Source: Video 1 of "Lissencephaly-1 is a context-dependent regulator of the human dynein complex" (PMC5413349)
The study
The authors use purified proteins and TIRF microscopy, with no cells, to ask how LIS1 and other cofactors affect the behaviour of the human dynein motor complex on microtubules.

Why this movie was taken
It is a microtubule gliding assay, in which motors are adsorbed on glass and microtubules are added on top with 2.5 mM ATP. The bright rods are stabilised (taxol/GMPCPP) microtubules made from porcine tubulin and labelled with HiLyte488-tubulin; dynein and LIS1 are not shown. Left panel ("dynein"): glass pre-incubated with 30 nM recombinant human dynein alone. Right panel ("dynein + LIS1"): glass pre-incubated with 30 nM dynein mixed with 6 µM LIS1 dimers (200-fold molar excess). Excess protein was washed out before microtubules were added. The panels are separate chambers. Images are 1 s apart; the printed clock runs from 0 to 299 s. Each frame is 54 µm wide according to the caption, probably meaning each panel; no scale bar is visible.

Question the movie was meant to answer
How do microtubules behave over 5 min on a dynein-coated surface, and does including LIS1 make any difference?

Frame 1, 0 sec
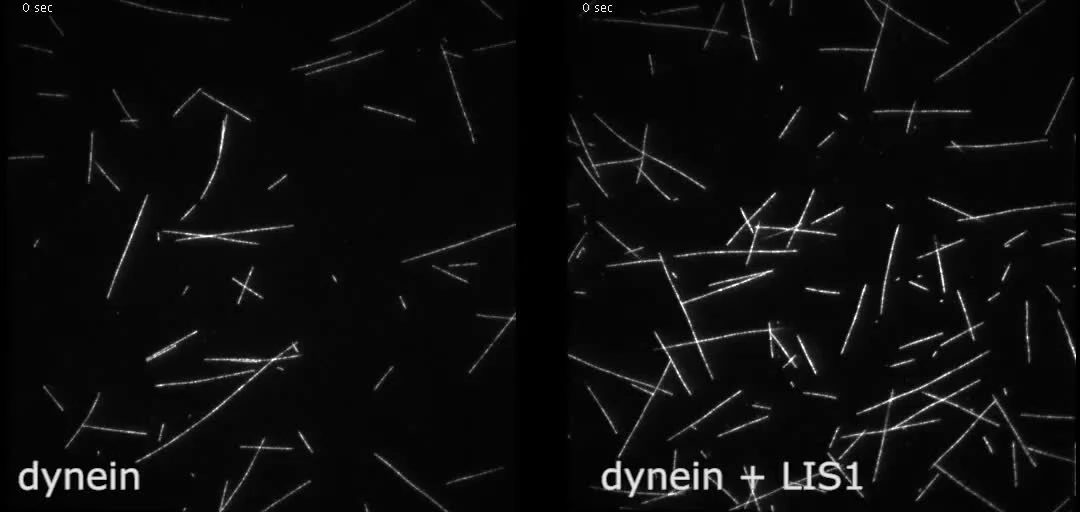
Dynein motors stuck to the glass hold microtubules at the surface and, fuelled by ATP, should push them along. Dynein walks toward a microtubule's minus end, so an anchored team should drive the filament plus end first, each motor's AAA+ ring turning ATP hydrolysis into a linker stroke while its stalk tip binds and releases tubulin. The filaments carry no polarity mark, so only movement could reveal which end leads. Human dynein alone is known to be largely autoinhibited, its two motor domains stacked in the "phi" form. LIS1 binds the motor ring; earlier work linked it to tighter microtubule binding and slower stepping, so it could brake gliding here, or help dynein into an active form. Because excess protein was washed out, any effect probably depends on LIS1 retained with dynein, or on a lasting change made during pre-incubation.

At 0 s both surfaces already hold microtubules, from about 1 to 20 µm long, mostly straight, in random directions and often crossing. The LIS1 chamber holds noticeably more, which could mean more binding-competent dynein or merely uneven loading between chambers. One frame cannot distinguish gliding from static attachment, so motor activity remains unknown.

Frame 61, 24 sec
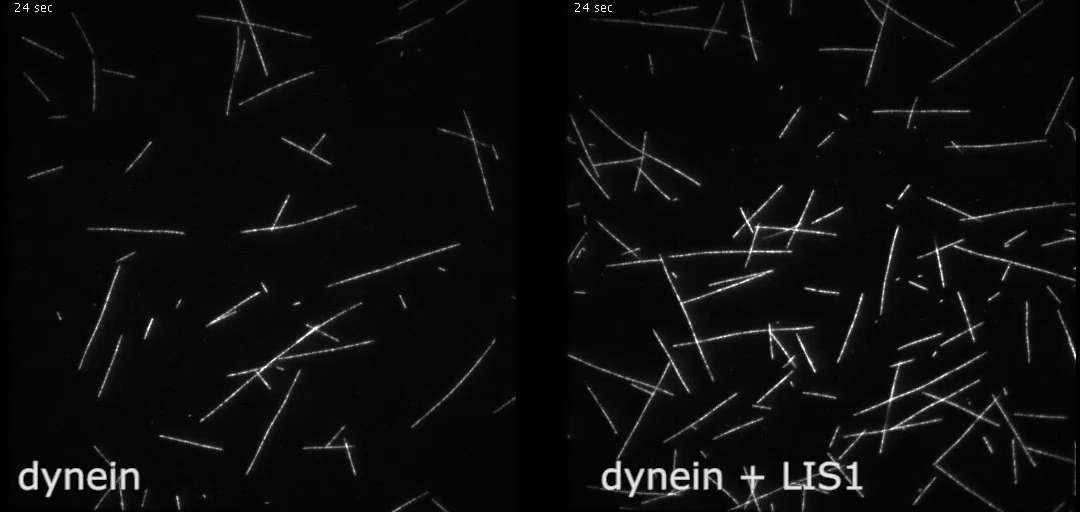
Dynein alone is driving sustained gliding: over 24 s many microtubules slide lengthwise by about 7–8 µm, roughly 0.3 µm/s. They keep their shapes, travel in different directions and pass over one another, which fits motor-driven transport with randomly oriented polarity and rules out bulk flow. Some of the shortest rods also swivel as they move, as expected where only a few motors hold them. Autoinhibition therefore does not prevent motility here; adsorption to glass probably opens some dyneins or lets teams work together. In other work, disrupting the phi form did not impair gliding speed [PMC5473941].

With LIS1, most microtubules stay attached but barely advance, typically near 0.01 µm/s, though two long filaments creep about 2 and 3 µm. New filaments land, one over 10 µm long, so the surface still captures microtubules. This favours a brake, with LIS1-bound dynein probably lingering in a tightly bound state and detaching slowly. LIS1 itself is an unlikely tether: in the companion control with LIS1 but no dynein, microtubules only touch or pivot briefly at the glass. Drag from idle dyneins could still look the same.

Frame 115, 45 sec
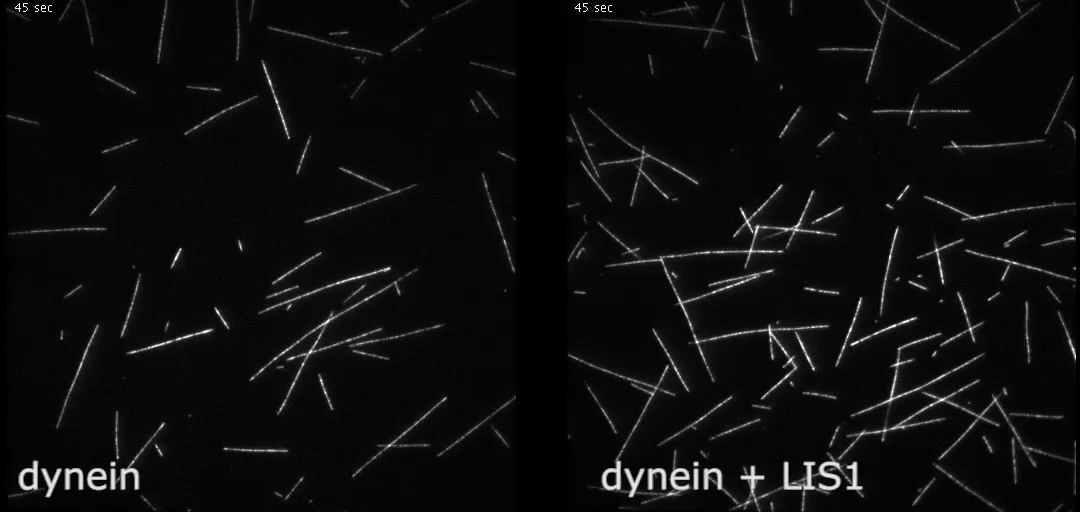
Dynein alone keeps transporting microtubules at a steady pace: individual filaments advance another 7–8 µm in 21 s, about 0.3–0.4 µm/s, with no obvious pausing, even at crossings. Filaments roughly 7 to 19 µm long move at similar speeds, so above a minimum motor number the pace is probably set by the motors' stepping cycle rather than by how many share the load. A few of the shortest rods pivot, one with little net travel, as if held at very few points.

With LIS1, most microtubules remain nearly still, yet a few creep lengthwise by about 1–2 µm (up to roughly 0.08 µm/s). Some motors there probably still cycle, working against others that release slowly or merely tether; complete dynein inactivation seems less likely. The slowing persists despite washout, consistent with retained LIS1.

A new filament lands in each chamber by 45 s, so both surfaces still capture microtubules; the clear difference is transport after capture.

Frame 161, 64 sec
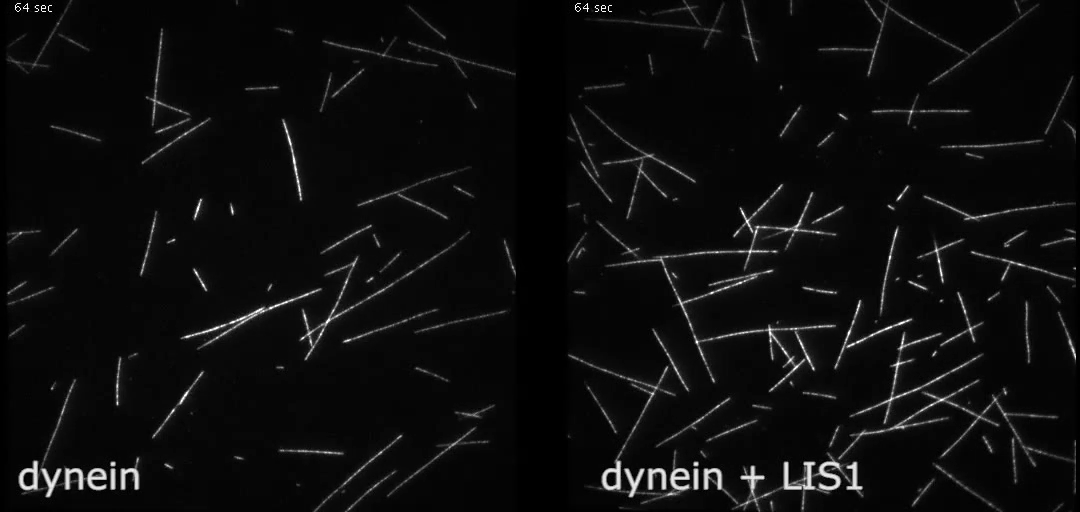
Microtubule polarity, not the glass, sets the direction of transport by dynein alone. Two long filaments meet head-on, then slide past each other almost side by side in opposite directions, each covering about 6–7 µm in 19 s (0.3–0.4 µm/s) without visible slowing. Randomly adsorbed dyneins can probably swivel on flexible tails to suit whichever filament they bind, so one motor field can drive both ways. The contact looks incidental, since nothing here needs to cross-link the filaments. A short rod also appears to turn from crossing a longer filament to lying along it, consistent with attachment at few points.

With LIS1, most filaments shift less than about 0.5 µm, while one glides lengthwise nearly 2 µm (about 0.1 µm/s). Local differences in LIS1 occupancy or motor number could explain this. The held filaments show no obvious buckling, so active motors probably build little compression against the brake. A new filament or two appears there, so capture continues.

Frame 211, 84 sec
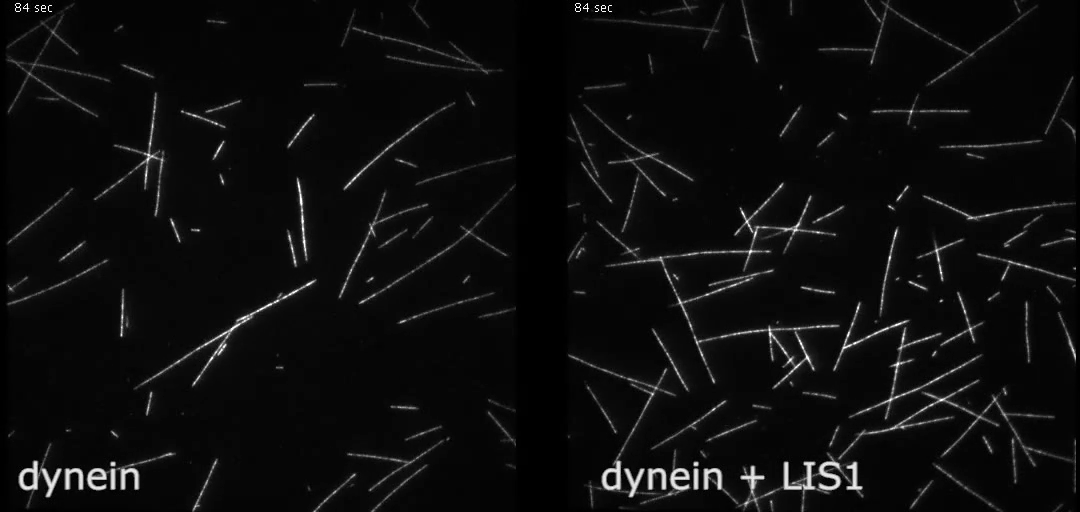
Dynein alone can put a newly captured microtubule to work almost at once. A filament about 15 µm long lands between 73 and 76 s and slides roughly 2.5 µm by 84 s, about 0.3 µm/s, matching its neighbours. The surface motors are therefore already competent, and once several engage, no slow activation step is apparent. The antiparallel pair has slid almost fully past one another, overlapping only near their ends, which confirms that their contact was incidental.

Not every filament there moves. One very short rod stays put throughout, and another travels briefly, then swivels in place. Each may be held by one or two inactive or poorly oriented dyneins, so stalling can occur without LIS1.

With LIS1, stalling is the rule, including for long filaments that should contact many motors. Most shift less than about 0.7 µm, while a few creep 1–1.6 µm (up to 0.08 µm/s). Poor contact with too few motors is thus an unlikely explanation; a shared brake or tethering fits better.

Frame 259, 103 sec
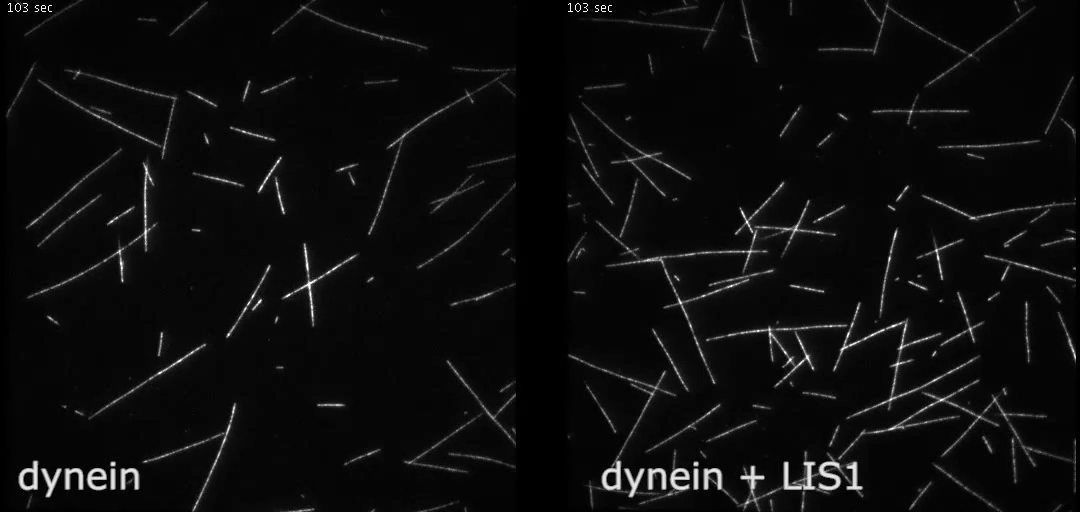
Dynein alone keeps its pace beyond 100 s. Most filaments slide another 5–8 µm in 19 s (about 0.3–0.4 µm/s), so neither ATP shortage nor motor failure is evident. The antiparallel pair has separated completely, each filament keeping its heading. Elsewhere, near-parallel neighbours 1–2 µm apart pass in opposite directions, again showing that each filament's polarity sets its course. A filament crosses another without obvious deflection. A rod about 1.5 µm long advances alongside a longer filament at nearly the same speed, probably because both have the same polarity, although lateral attachment is possible. Two tiny rods remain stalled.

With LIS1, most filaments still shift less than 0.5 µm. A few creep about 1 µm (roughly 0.06 µm/s) in different directions, so this is not stage drift but probably weak motor output. Inhibition shows no clear recovery despite washout. Retained LIS1 releasing slowly, or a lasting change in dynein, would explain that; idle dyneins acting as anchors also remain possible.

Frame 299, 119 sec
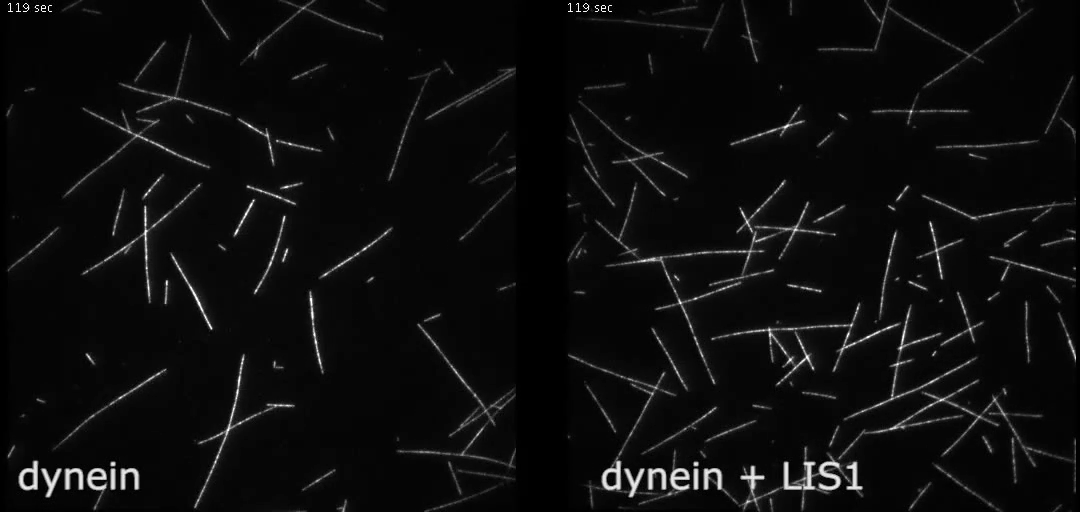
Dynein alone puts newly captured microtubules straight to work. A filament about 9 µm long lands between 108 and 111 s and slides nearly 3 µm by 119 s. A shorter one landing by 116 s covers about 1 µm in 3 s, at the same 0.3–0.4 µm/s as its neighbours. A rod under 1 µm travels 4–5 µm at about 0.3 µm/s, so even very few engaged motors can reach full speed. Another short rod, almost stationary until 108 s, turns and glides away, probably after active motors engage it. The rod noted beside a longer filament gains about 1 µm on it, arguing against lateral attachment. One filament nearly vanishes as its free end waves off the glass, probably after sliding past its last firm attachment.

With LIS1, a filament about 8 µm long lands by 116 s but barely moves in its first 3 s. Most others shift under 0.5 µm, while one creeps about 1.4 µm. Capture is intact, but productive stepping remains suppressed.

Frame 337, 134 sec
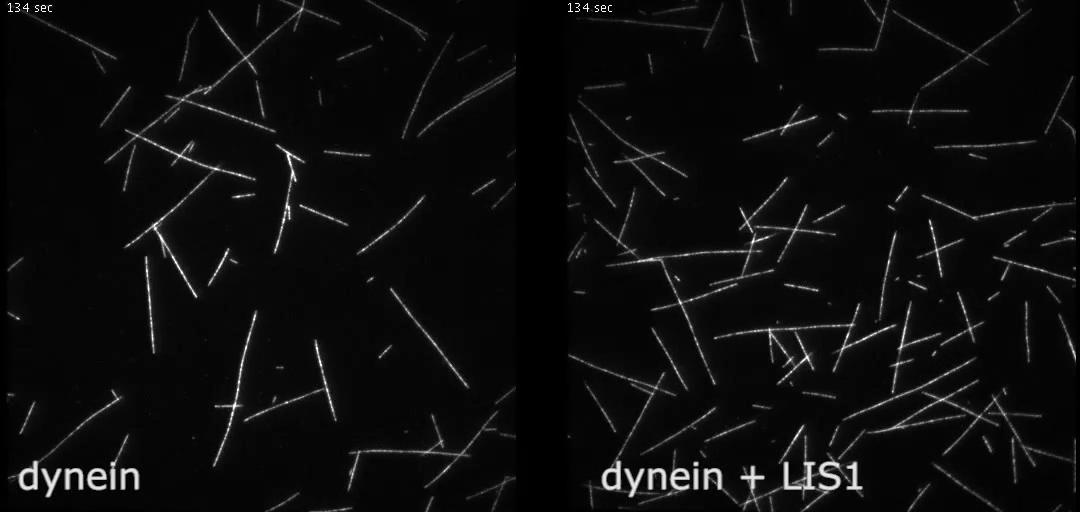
Dynein alone captures a microtubule by one point, then the motors pull it flat and transport it. At 124 s a new filament shows only as a bright spot, probably an end held while the rest projects into solution. By 126 s it lies flat as a rod about 3 µm long, and it then glides about 2.5 µm in 8 s. Most neighbours keep to 0.3–0.4 µm/s.

Crossings are not always neutral. One curved filament's front stops advancing visibly at a longer filament from about 126 s, while its rear moves another 2–3 µm. Its flexible leading tip, bound by few motors, was probably turned along the other filament, where overlap hides it. Lifting off the glass is an alternative.

With LIS1, most filaments still shift less than about 0.5 µm in 15 s, and one creeps about 1.4 µm (0.09 µm/s). At least one more appears to land by 134 s. The brake persists without blocking capture, and these data still cannot separate slow motor release from tethering.

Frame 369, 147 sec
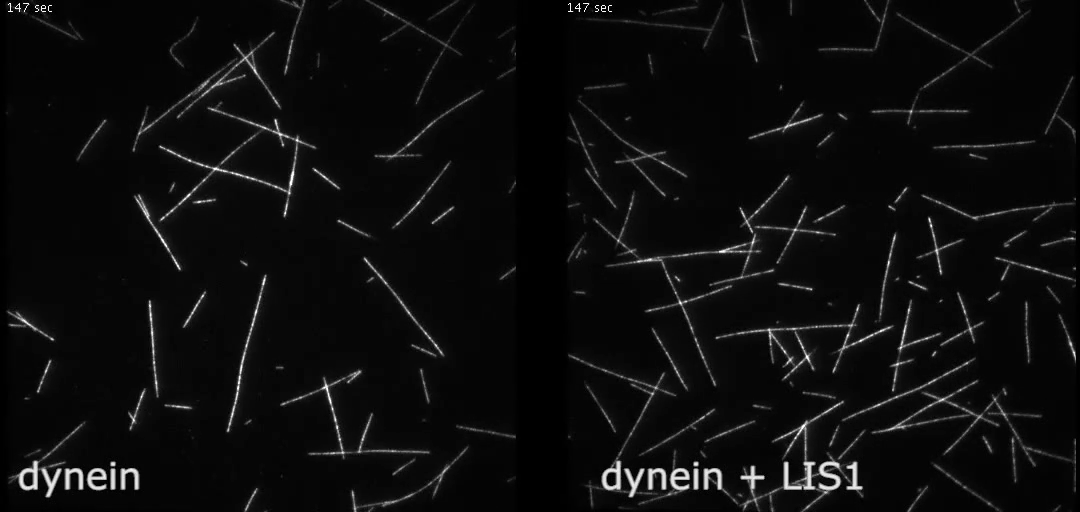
Dynein alone now shows how a randomly oriented motor field sorts a tangle. Several filaments that met end to end or crossed at 134 s separate by 147 s, a longer one sliding out one way and shorter ones leaving in other directions, at about 0.3 µm/s. The curved filament seemingly stopped at a longer one is across it by 136 s, about 4 µm of its front reappearing within 2 s. That front had probably been lifted or turned along its neighbour, so it was not blocked. Two short rods swing into line with longer filaments and travel the same way, probably because few motors hold them.

One thin filament instead buckles from about 136 s into a hook with little net progress. Motors behind probably push against a front held by an inactive dynein.

With LIS1, most filaments still shift 0.6 µm or less, none buckling visibly, and one about 9 µm long lies down between 141 and 147 s. A rod whose front is off the glass slides at about 0.15 µm/s until 143 s; at 144 s the front settles flat and the rod almost stops. More engaged motors may thus mean a stronger brake.

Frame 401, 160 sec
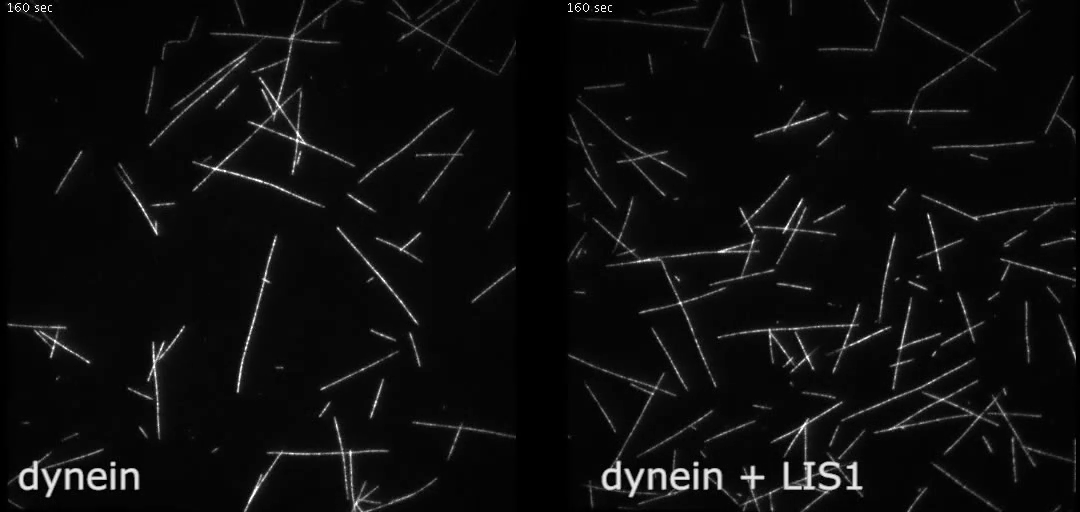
Dynein alone still drives steady, polarity-set transport: a filament about 17 µm long and its neighbours each slide roughly 4–4.5 µm in 13 s (0.3–0.35 µm/s). The pinned filament's hook becomes a sharper, step-like double bend with little net progress, supporting the earlier idea that active motors push against a front that does not release. Bending a stiff microtubule this tightly probably takes several motors pulling on closely spaced points.

A filament about 13 µm long is captured progressively, with roughly 9 µm visible at 158 s and the rest by 160 s, as motors or thermal motion probably bring its free part down. A rod under 1 µm long glides nearly 3 µm and begins crossing the longest filament, while two other tiny rods remain stalled.

With LIS1, a filament about 4 µm long lands by 155 s and then stays put. Others creep at most about 0.7 µm without obvious buckling, so suppressed stepping, rather than failed capture, still fits.

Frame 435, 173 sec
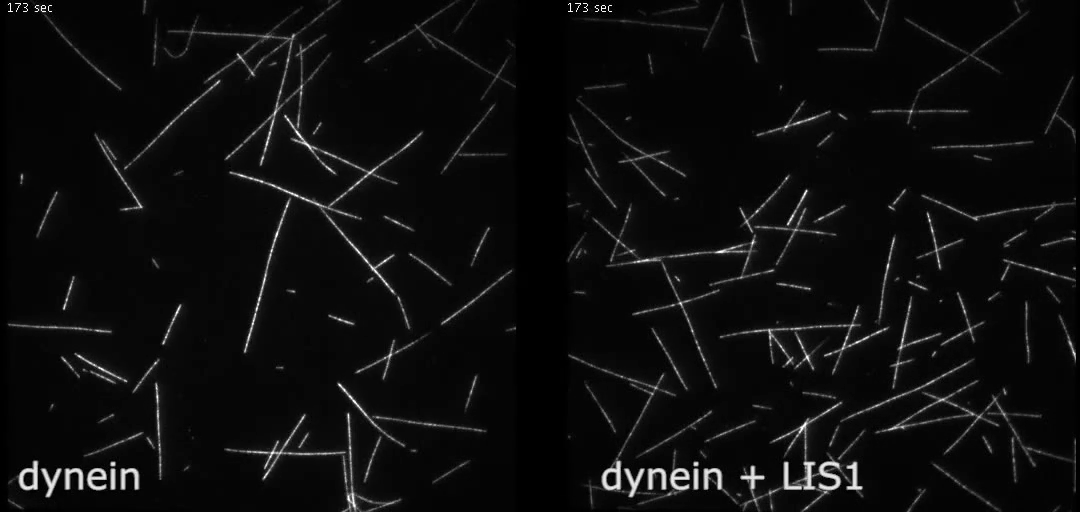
Dynein alone continues to sort crossed filaments by polarity. In the lower-left tangle, two short filaments slide past each other in opposite directions while a longer one leaves downward. Each covers about 4 µm in 13 s (0.3 µm/s), and all three separate cleanly. The tiny rod seen crossing the longest filament clears it and keeps going at about 0.2 µm/s. Another rod under 1 µm glides nearly 4 µm, then turns, as expected with few motors steering it. A filament about 9–10 µm long lands between 169 and 171 s and is already sliding by 173 s.

The pinned filament's double bend becomes a U about 3 µm across. One hold probably released and let its end swing to new motors, while another still resists; the filament gliding across it may also contribute.

With LIS1, most filaments shift under 0.5 µm and a few creep 0.7–0.9 µm. One short filament appears to land. Stepping thus remains suppressed, with no sign of recovery.

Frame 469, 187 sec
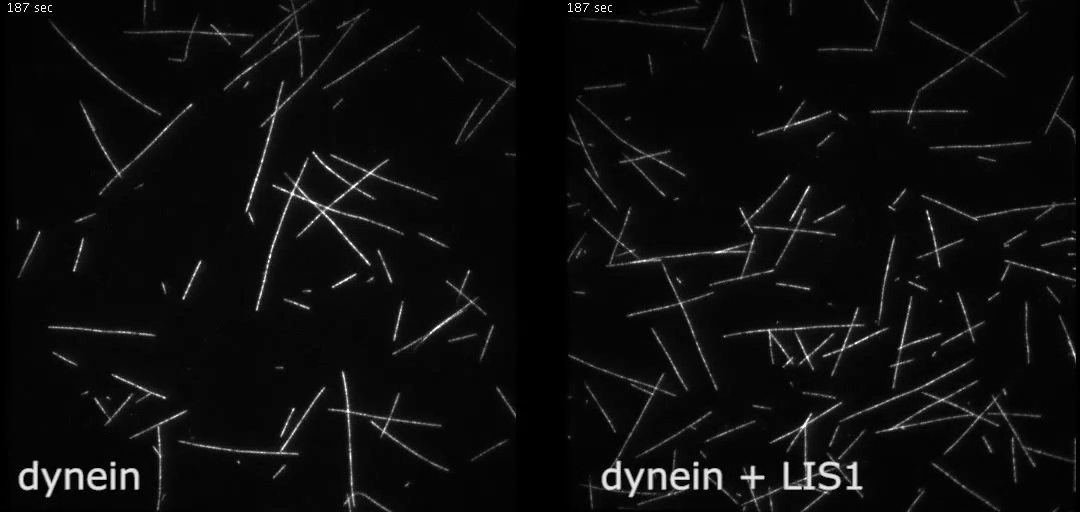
Dynein alone keeps transporting microtubules along polarity-set paths, so crossings are still being resolved. Long filaments slide about 4–4.6 µm in 14 s (roughly 0.3 µm/s). One short rod crosses a long filament and clears it, while another leaves the end it was touching in a different direction. A rod little over 1 µm long lands by 176 s and then covers about 4 µm in 11 s (0.36 µm/s), so freshly captured rods still find competent motors.

Very small rods are less consistent: one jumps about 1 µm by 176 s, pauses, then inches on, while another never moves. Few contacts probably leave each at the mercy of individual motors. The pinned filament opens from a U into an angular hook as one arm swings down, yet stays trapped, so at least one hold probably persists.

With LIS1, most filaments shift under 0.5 µm and a few about 0.6 µm, without obvious buckling. More than three minutes in, the brake shows no recovery.

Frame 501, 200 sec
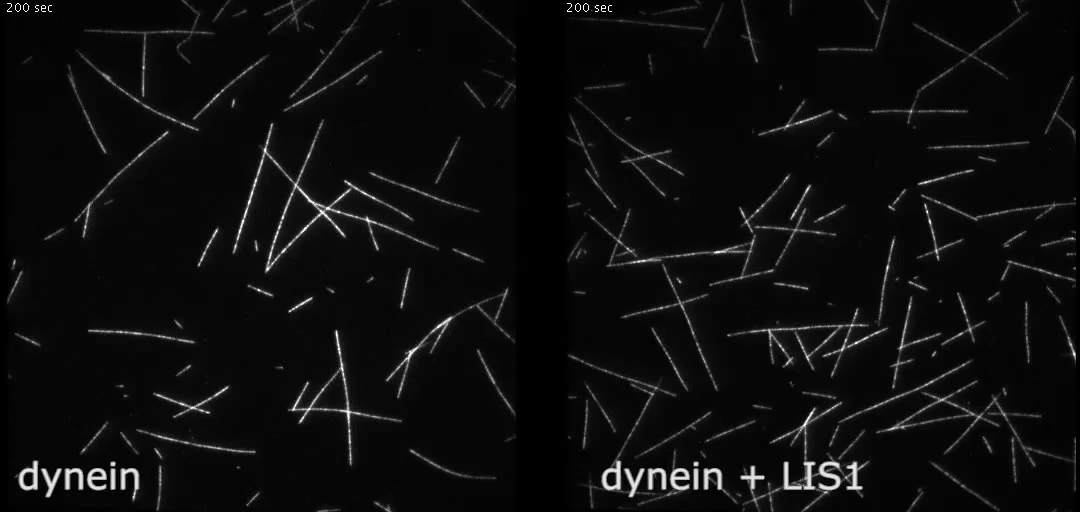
Dynein alone keeps driving the usual transport, with long filaments sliding about 4–4.5 µm in 13 s (0.3–0.35 µm/s). Two overlapping filaments slide apart in roughly opposite directions, while two others now meet as a "V" simply because their paths cross. A filament about 6 µm long lands by 192 s and is soon gliding. Very small rods again show how variable a few motors can be: two stay fixed, but one stalled until about 193 s then moves about 2 µm as a short filament crosses it. It heads the opposite way from that filament, so surface motors probably move it rather than drag from its neighbour. The pinned filament folds into a serpentine S without escaping, as motors probably keep pushing against a persistent hold.

With LIS1, a filament about 6 µm long lands by 193 s and then scarcely moves. Most others shift under 0.5 µm, one about 0.7 µm, without buckling, so newly captured filaments meet the same brake as old ones.

